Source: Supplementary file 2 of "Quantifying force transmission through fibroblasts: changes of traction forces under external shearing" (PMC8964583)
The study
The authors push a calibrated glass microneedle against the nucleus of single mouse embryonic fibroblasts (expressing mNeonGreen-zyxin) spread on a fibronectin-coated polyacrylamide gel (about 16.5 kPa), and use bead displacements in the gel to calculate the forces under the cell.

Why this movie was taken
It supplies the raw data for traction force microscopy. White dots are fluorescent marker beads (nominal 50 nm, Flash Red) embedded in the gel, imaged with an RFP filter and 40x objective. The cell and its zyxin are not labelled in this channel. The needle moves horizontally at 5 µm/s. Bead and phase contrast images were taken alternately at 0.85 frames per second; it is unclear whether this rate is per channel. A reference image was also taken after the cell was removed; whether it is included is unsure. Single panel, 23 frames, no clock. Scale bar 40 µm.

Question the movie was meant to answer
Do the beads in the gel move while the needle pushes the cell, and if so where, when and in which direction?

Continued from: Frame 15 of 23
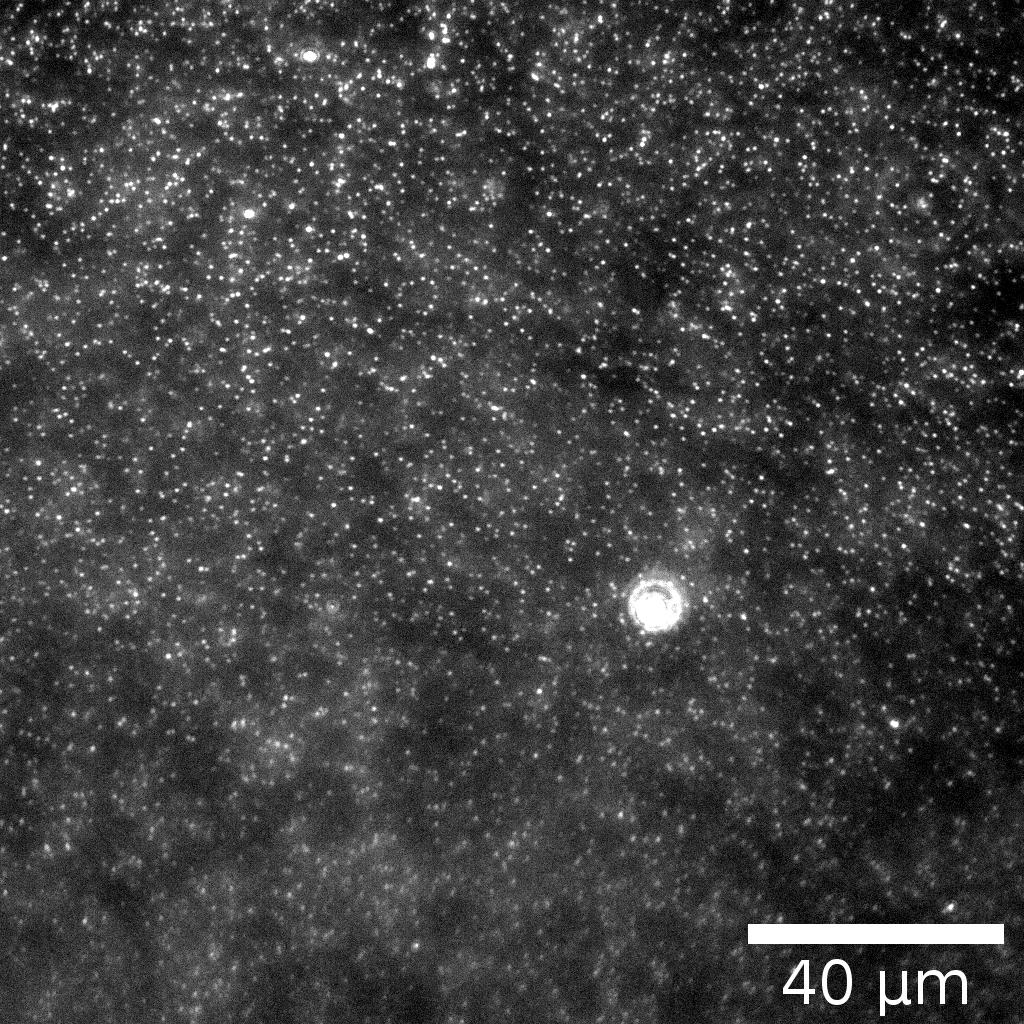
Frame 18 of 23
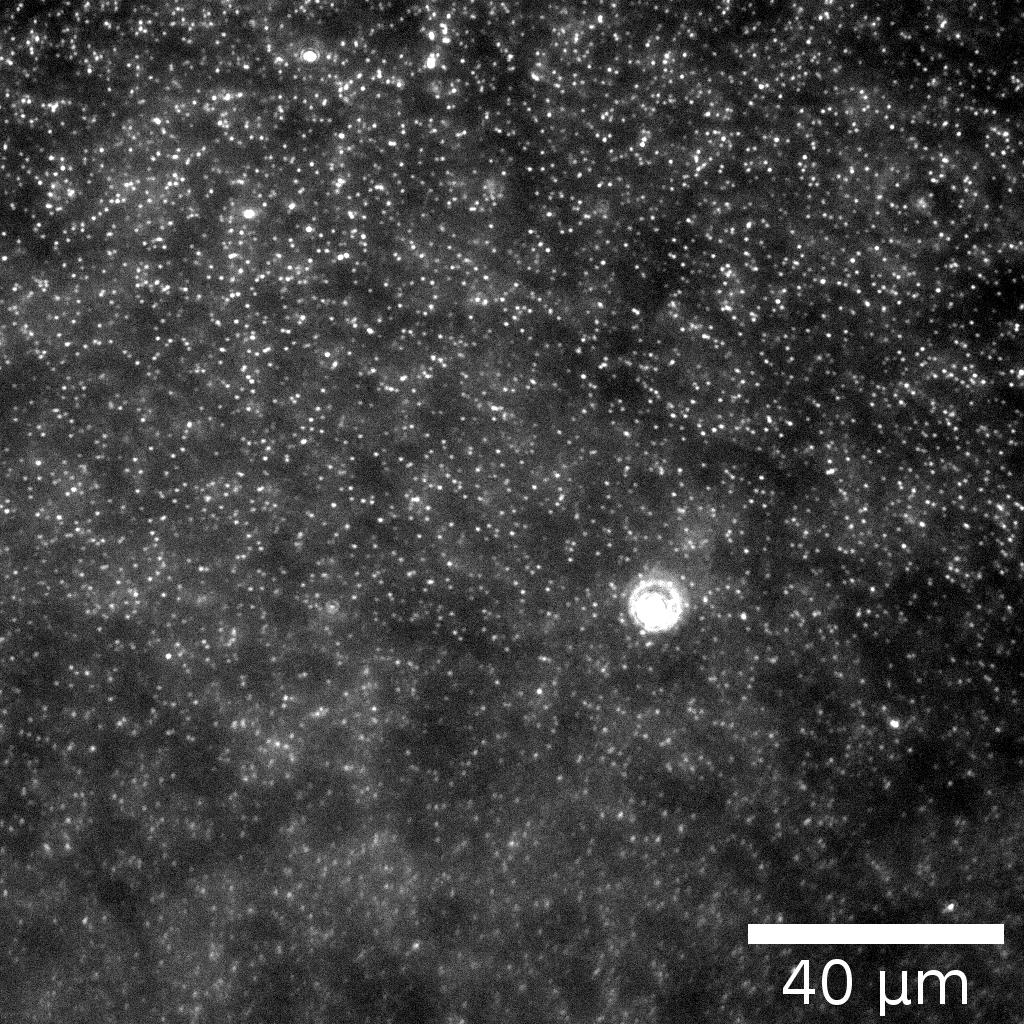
The fibroblast's added traction reaches about 0.11 µm of gel displacement on average beneath the lamella and about 0.15 µm at its strongest, but it is beginning to level off. The patch beside the nucleus rose quickly until about frame 16 and the lamella average hardly changes between frames 17 and 18.

The beads beneath the lamella have crept toward the cell centre, as they would if tension there had risen. Active myosin contraction should also draw the side arm inward, yet the gel beneath that arm has stayed within the noise. One-directional load from the needle therefore explains the pattern better than a general contraction.

About 19.9 seconds in, the needle tip has passed the nuclear region and is reaching the concave edge of the cell, dragging cytoplasm with it. The levelling probably means that the cell body has started to yield or the needle to slip along it, so that further travel adds less load to the adhesions.

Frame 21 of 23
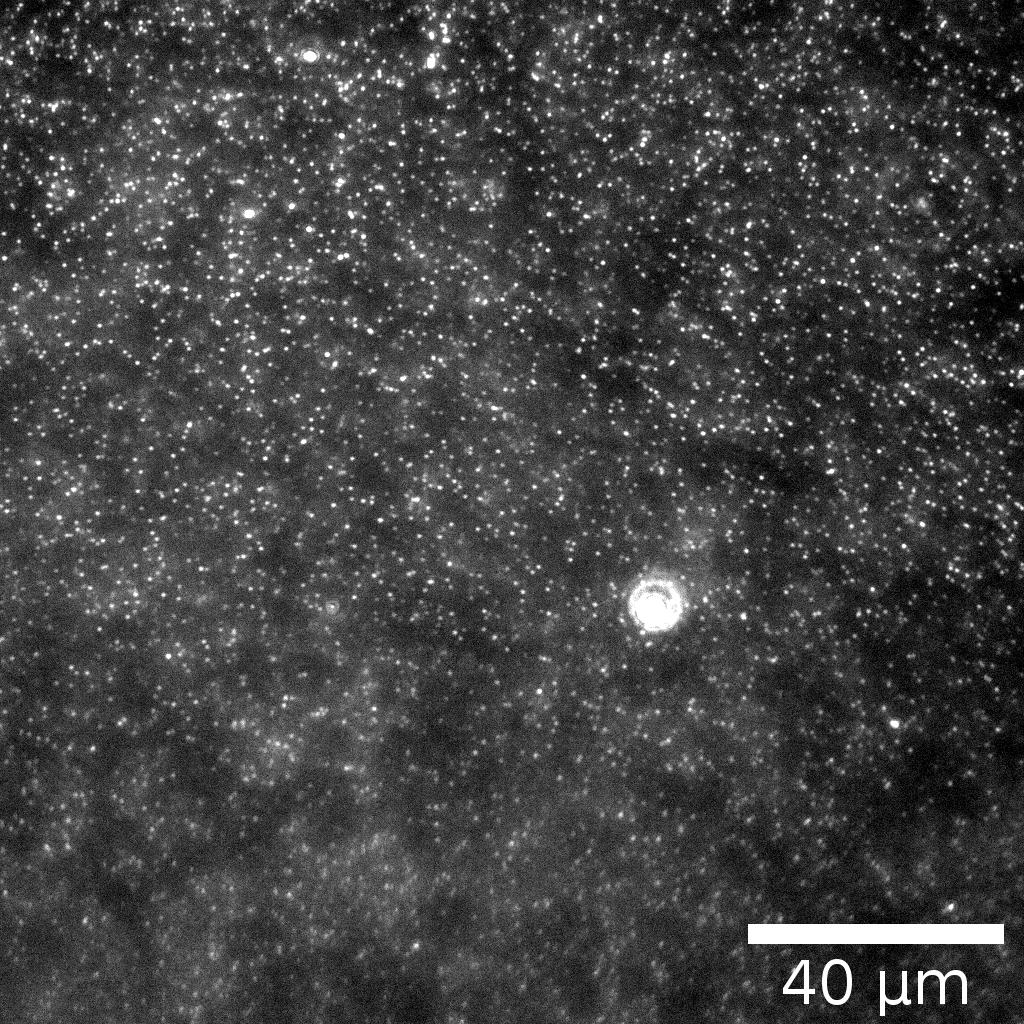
The fibroblast is near the limit of what it can hold. Gel displacement beneath the lamella averages about 0.11 µm, little more than at frame 18, but at its centre the peak has climbed to about 0.22 µm in the push direction. The load is concentrating on a few places while the rest of the cell passes on no more.

Over the same 3.5 seconds the nuclear region moves another 1.3 µm, to about 4.5 µm in all, so it is now outrunning the gel, whereas earlier the two rose together. The needle tip also lurches about 3 µm between frames 19 and 20 and pushes the cell's concave edge out into a bulge. The cell body is probably yielding, by stretching of its cytoskeleton or slip along the needle.

The curved dark band in the haze is the needle's own shadow: it lies where the paired film puts the shaft and has travelled with it since the early frames, over beads that do not move.

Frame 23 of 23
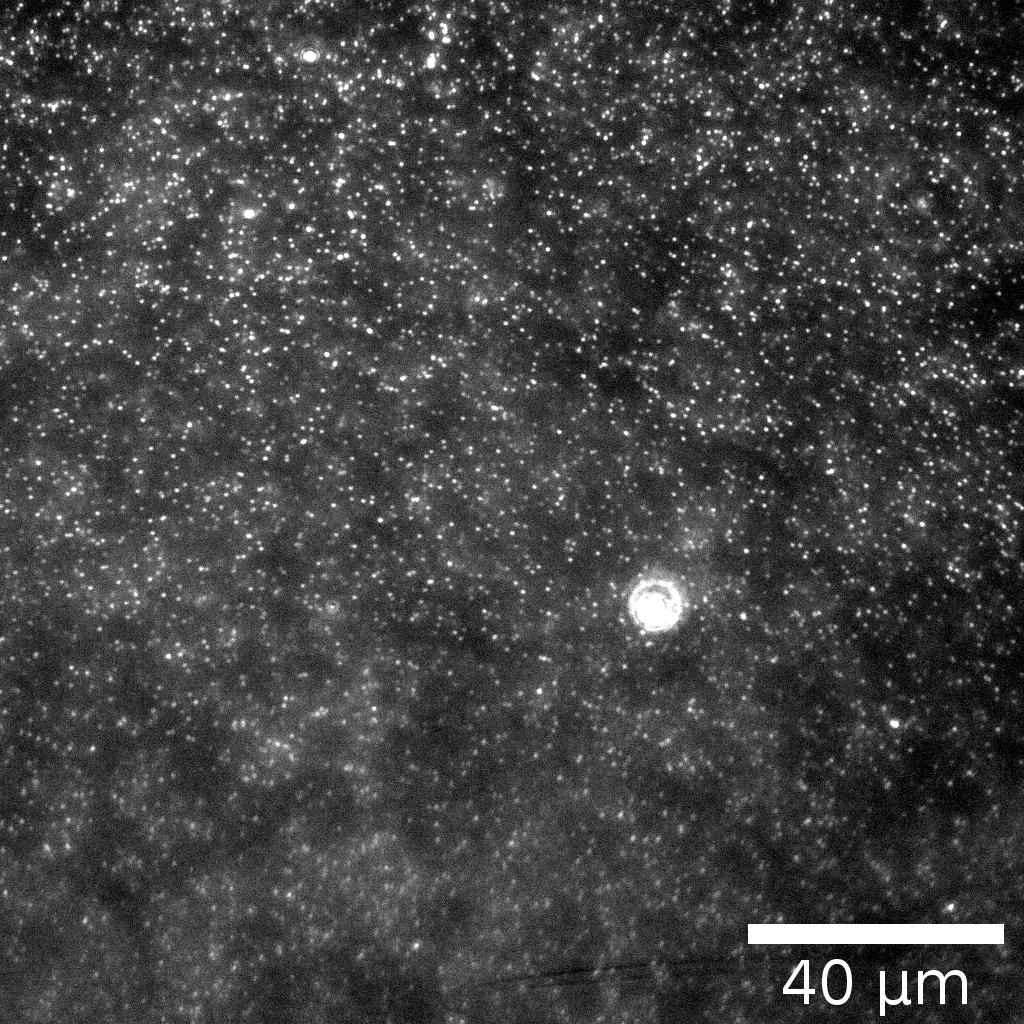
The fibroblast loses its grip, and the gel springs back. Between frames 21 and 22 the beads beneath the lamella jump up to about 0.36 µm outward, those under its far tip about 0.17 µm and those under the side arm about 0.15 µm, each away from the cell centre; frame 23 adds a smaller remainder, to about 0.4 µm in all. The paired phase contrast film shows the cell still spread at 24.6 seconds and peeled off as a whole, trailing from the needle, at 25.7 seconds. The adhesions therefore released nearly together, within about a second.

The recoil overshoots the starting positions. At frame 1 the gel was already drawn toward the cell centre by about 0.2 µm under the lamella tip, the side arm and the foot, and by up to 0.34 µm under the lamella. That is probably mostly the resting traction of actomyosin, although the needle was already touching. The push then added to it behind the needle and roughly halved it under the foot.

The dark streaks near the lower edge, faint in frame 22 and clear in frame 23, are the shadow of the needle, which sprang some 75 to 80 µm forward when the cell let go.

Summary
A spread fibroblast pulls inward on its gel: myosin II tenses actin stress fibres, and integrin-based focal adhesions pass that tension to fibronectin. The nucleus is tied into this network, partly through LINC complexes, so a push near it should change the forces at the adhesions. The paired phase contrast film shows this cell, with the needle already in contact at frame 1, and times the frames 1.17 seconds apart.

The beads beneath the cell moved, though mostly by less than the eye can resolve. From about frame 3 the gel beneath the lamella, behind the needle, was drawn steadily in the push direction, first at its outer margin and then nearer the nucleus, reaching about 0.11 µm on average and 0.22 µm at most by frame 21. The gel followed the nuclear region in proportion until about frame 18, at roughly a thirtieth of its displacement, then levelled off as the cell body yielded. Between frames 21 and 22 the cell came off and the gel recoiled outward by up to 0.36 µm. The dark band and late streaks are the needle's shadow.

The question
Yes. Where: mainly beneath the lamella and beside the nucleus, less under its far tip and the foot of the tapered arm, and not measurably under the side arm or in bare gel, where scatter is about 0.01 µm. When: detectable from about frame 3 (2.3 seconds), rising until about frame 18 (20 seconds), then slower, with sudden release between frames 21 and 22 (about 24 to 25 seconds). Direction: along the push until release, then outward from the cell centre at the lamella and arms. By my rough estimate the load shared beneath the lamella was some tens of nanonewtons; a proper traction calculation is needed. The beads cannot show how much load passed through the nucleus itself, because the needle also pressed on cytoplasm and cortex.

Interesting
1. The push redistributed traction instead of raising it everywhere. Using the cell-free frame 23 as reference, inward pull grew beneath the lamella, fell by about half under the foot and stayed the same under the side arm. Confidence is high for the lamella, moderate for the foot, where focus is poorer. Traction maps, with pushes in the opposite direction, would test it.

2. The gel stopped keeping pace with the nucleus before the cell detached. The cytoskeleton may have yielded, the needle may have slipped or some adhesions may have been failing. Confidence is moderate for the change, low for its cause. Imaging zyxin and actin during the push, with and without LINC disruption, would help separate these.

3. The final release exposed resting traction of about 0.2 to 0.3 µm of gel displacement, comparable to or larger than what the push added. Confidence is high that the gel recoiled past its starting position, moderate that this was myosin tension, because the needle already touched the cell at frame 1. A bead image before contact, or myosin inhibition, would settle it.

